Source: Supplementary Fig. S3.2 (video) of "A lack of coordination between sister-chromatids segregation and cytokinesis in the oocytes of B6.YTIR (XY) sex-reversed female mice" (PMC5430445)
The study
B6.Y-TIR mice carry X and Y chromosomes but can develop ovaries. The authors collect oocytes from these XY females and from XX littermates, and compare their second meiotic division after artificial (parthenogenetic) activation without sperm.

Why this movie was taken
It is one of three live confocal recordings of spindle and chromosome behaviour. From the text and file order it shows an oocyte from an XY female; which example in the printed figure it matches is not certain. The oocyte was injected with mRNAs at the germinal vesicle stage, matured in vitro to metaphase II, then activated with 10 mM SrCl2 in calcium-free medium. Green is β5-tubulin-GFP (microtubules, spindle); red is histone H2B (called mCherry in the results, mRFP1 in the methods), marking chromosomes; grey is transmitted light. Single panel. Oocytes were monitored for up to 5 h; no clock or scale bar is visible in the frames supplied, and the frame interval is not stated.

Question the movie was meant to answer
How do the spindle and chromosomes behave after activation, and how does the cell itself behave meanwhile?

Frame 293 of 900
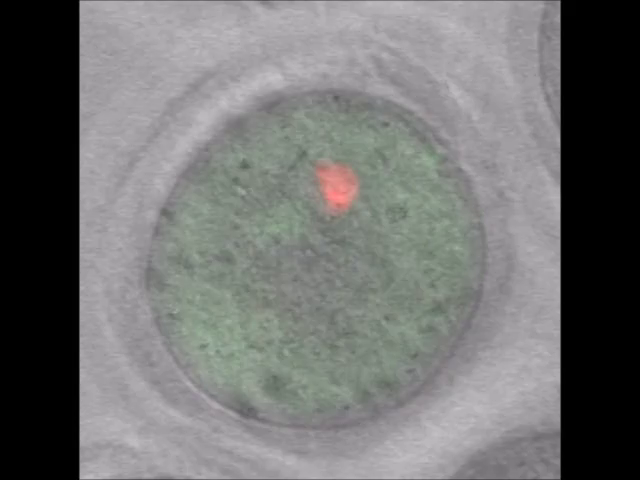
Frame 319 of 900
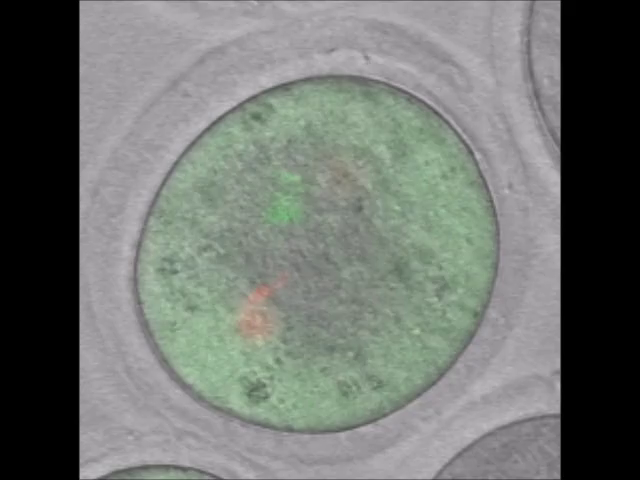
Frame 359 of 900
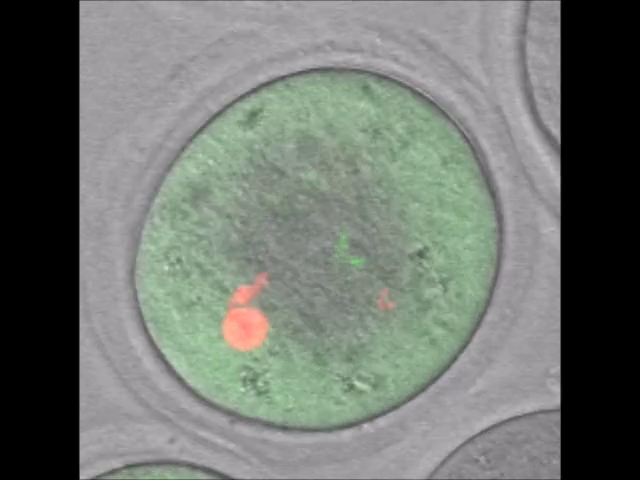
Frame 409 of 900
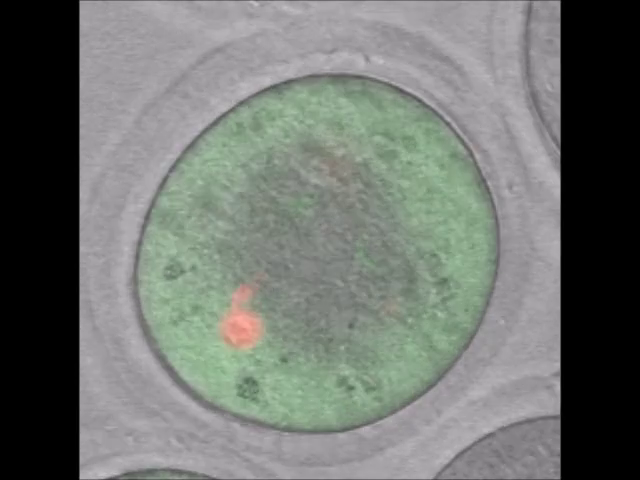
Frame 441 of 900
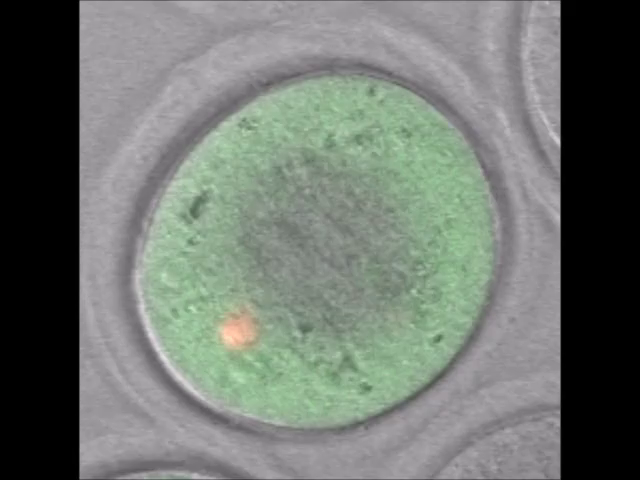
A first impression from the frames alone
Chromatin and a chromatin-free midzone remnant all disperse outward, suggesting displacement by bulk cytoplasm. Seen: after most of the spindle is gone, both nuclei move outward and then stop. The stranded chromosome also moves outward, and the isolated tubulin-GFP spot goes from near the egg centre (about frame 308) to nearly half a radius out (frames 589-871). The spot and chromosome travel in a similar direction, with a roughly stable gap between frames 589 and 871. The spot carries no visible chromatin, so attraction of DNA to the cortex would not directly explain its movement. Inference: an enlarging or consolidating central domain, or cytoplasmic flow, may push all these bodies outward. That would offer a common cause for separation continuing without a spindle.

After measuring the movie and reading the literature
Nuclei and spindle leftovers leave the egg centre
In one activated XY mouse egg (1 of 1 in this movie; 0 of 2 comparable fluorescent movies repeat it), two new nuclei, a stray chromosome and two DNA-free scraps of spindle all ended farther from the centre while a granule-poor zone formed there, but whether that zone pushed them is untested.

Untested first: what moves these bodies. Granules could not be followed between passes, and there is no drug or organelle marker. What follows is one egg.

The XY egg starts a furrow that regresses, keeps both chromatid sets and loses its spindle in the interior. After depth-matching passes, 5 of 5 bodies end farther from the centre. The nuclei go from 0.3-0.5 to 0.65-0.7 egg radii, the stray chromosome from 0.36 to 0.66, and the DNA-free tubulin spot from 0.13 to 0.47. The outline is stable, so this is not drift, though the upper nucleus's gain is largely along the inferred z axis. The spot and the chromosome travel about 50 degrees apart, and a second remnant closes on the upper nucleus. Directions are more radial than chance, but only at p=0.04 if paired bodies are not independent.

Meanwhile the centre loses tubulin-GFP (18 to 5 units, outer ring unchanged) and nearly all dark granules. The low-GFP core grows to about 0.37 radii, but its half-maximum edge does not expand. The spot sits at the core's edge, which fits displacement and not attraction of DNA to the cortex.

Several measurements go against one common push. Simple displacement by the core gives over four fifths of the spot's travel but a third of nucleus A's and the chromosome's. Pass-to-pass changes follow the core only for the two nuclei, not for the chromosome or remnants. About half of the nuclear separation comes while midzone tubulin is still present.

It repeats in 0 of 2 fluorescent movies. In the second XY egg chromatin moves inward. In the XX egg a central zone is present and the retained nucleus moves inward. In one transmitted-light XY egg two pronuclei separate late, one outward and one inward.

The paper prints this egg's endpoint (Fig. 6) and says the pronuclei formed at the centre. Two nuclei without a polar body are common in its counts (Fig. 5), and Fig. 7 shows one set near the surface at 2 h. It does not report the later outward travel. The nearest mouse study opened describes inward pronuclear movement without global flow. What is left as new is a single-egg observation; its cause, and how often it happens, are unknown.

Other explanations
1. Each body is moved by its own microtubule or actin forces and the centre fills passively, 35%. For: the nuclei separate before the zone is established; T travels to B; the late C-S gap is constant, as a tether would give; zone timing does not match C, S or T. Against: similar plateaus; no microtubules visible around the nuclei.

2. One shared radial flow or push moves everything (first reader), 12%. For: 5 of 5 bodies end outward, with directions more radial than chance (p=0.007 to 0.04). Against: remnant cosines are only 0.39; T converges on B; core growth explains a third of A's and C's travel; no granule flow measured; 0 of 2 fluorescent repeats.

3. RanGTP/Arp2/3 attraction of chromatin to the cortex, 8%. For: in the 2 h XY egg printed in Fig. 7 one chromatid set is near the oolemma with ORC4 and F-actin above it. Against: S shows no chromatin; bodies stop at 0.65-0.7R.

4. Focus, drift or slice-order artefact, 5%. Against: depth-matched slices, stable outline. For: B and T gains depend on the inferred z step.

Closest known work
Nearest opened: PMC7864974, pronuclear migration in mouse zygotes. Same: live tracking, spindle remnants (said to hold the female pronucleus away from the surface), flow analysis. Differs: movement is inward; PIV finds local but no global flow; outward drift is reported only for aMTOCs under dynein inhibition.
PMC7054987 (opened): chromatin-free large objects are moved non-specifically, but toward the centre, in prophase I and meiosis I.
PMC5430445 (source, opened): same egg, endpoints only.
PMC7759381 (not opened, abstract): outward co-movement of microtubules, organelles and actin in frog egg extract.
PMC6168559 (not opened, abstract): post-anaphase actin-driven spindle movement to the cortex.
Left as new: in one egg, outward displacement of two retained nuclei together with DNA-free spindle remnants as a central zone forms.

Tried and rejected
Granule flow by patch matching: uninformative. First core segmentation: faulty, because saturated periphery was masked to zero; replaced in a check. Nucleus A edge distance of +0.05 in early passes: blanking artefact. First S3.3 and S3.1 averages mixed a cortical spot or different chromatid sets; body-by-body lists confirm inward movement. In the XX egg the inner set also goes outward earlier (0.51 to 0.72R, f401-f481) as the spindle anchors for polar-body extrusion. Speeds not used: frame interval unstated. Missing and not runnable here: granule tracking at finer time steps, an organelle marker, actin, Arp2/3 or nocodazole treatment after anaphase.

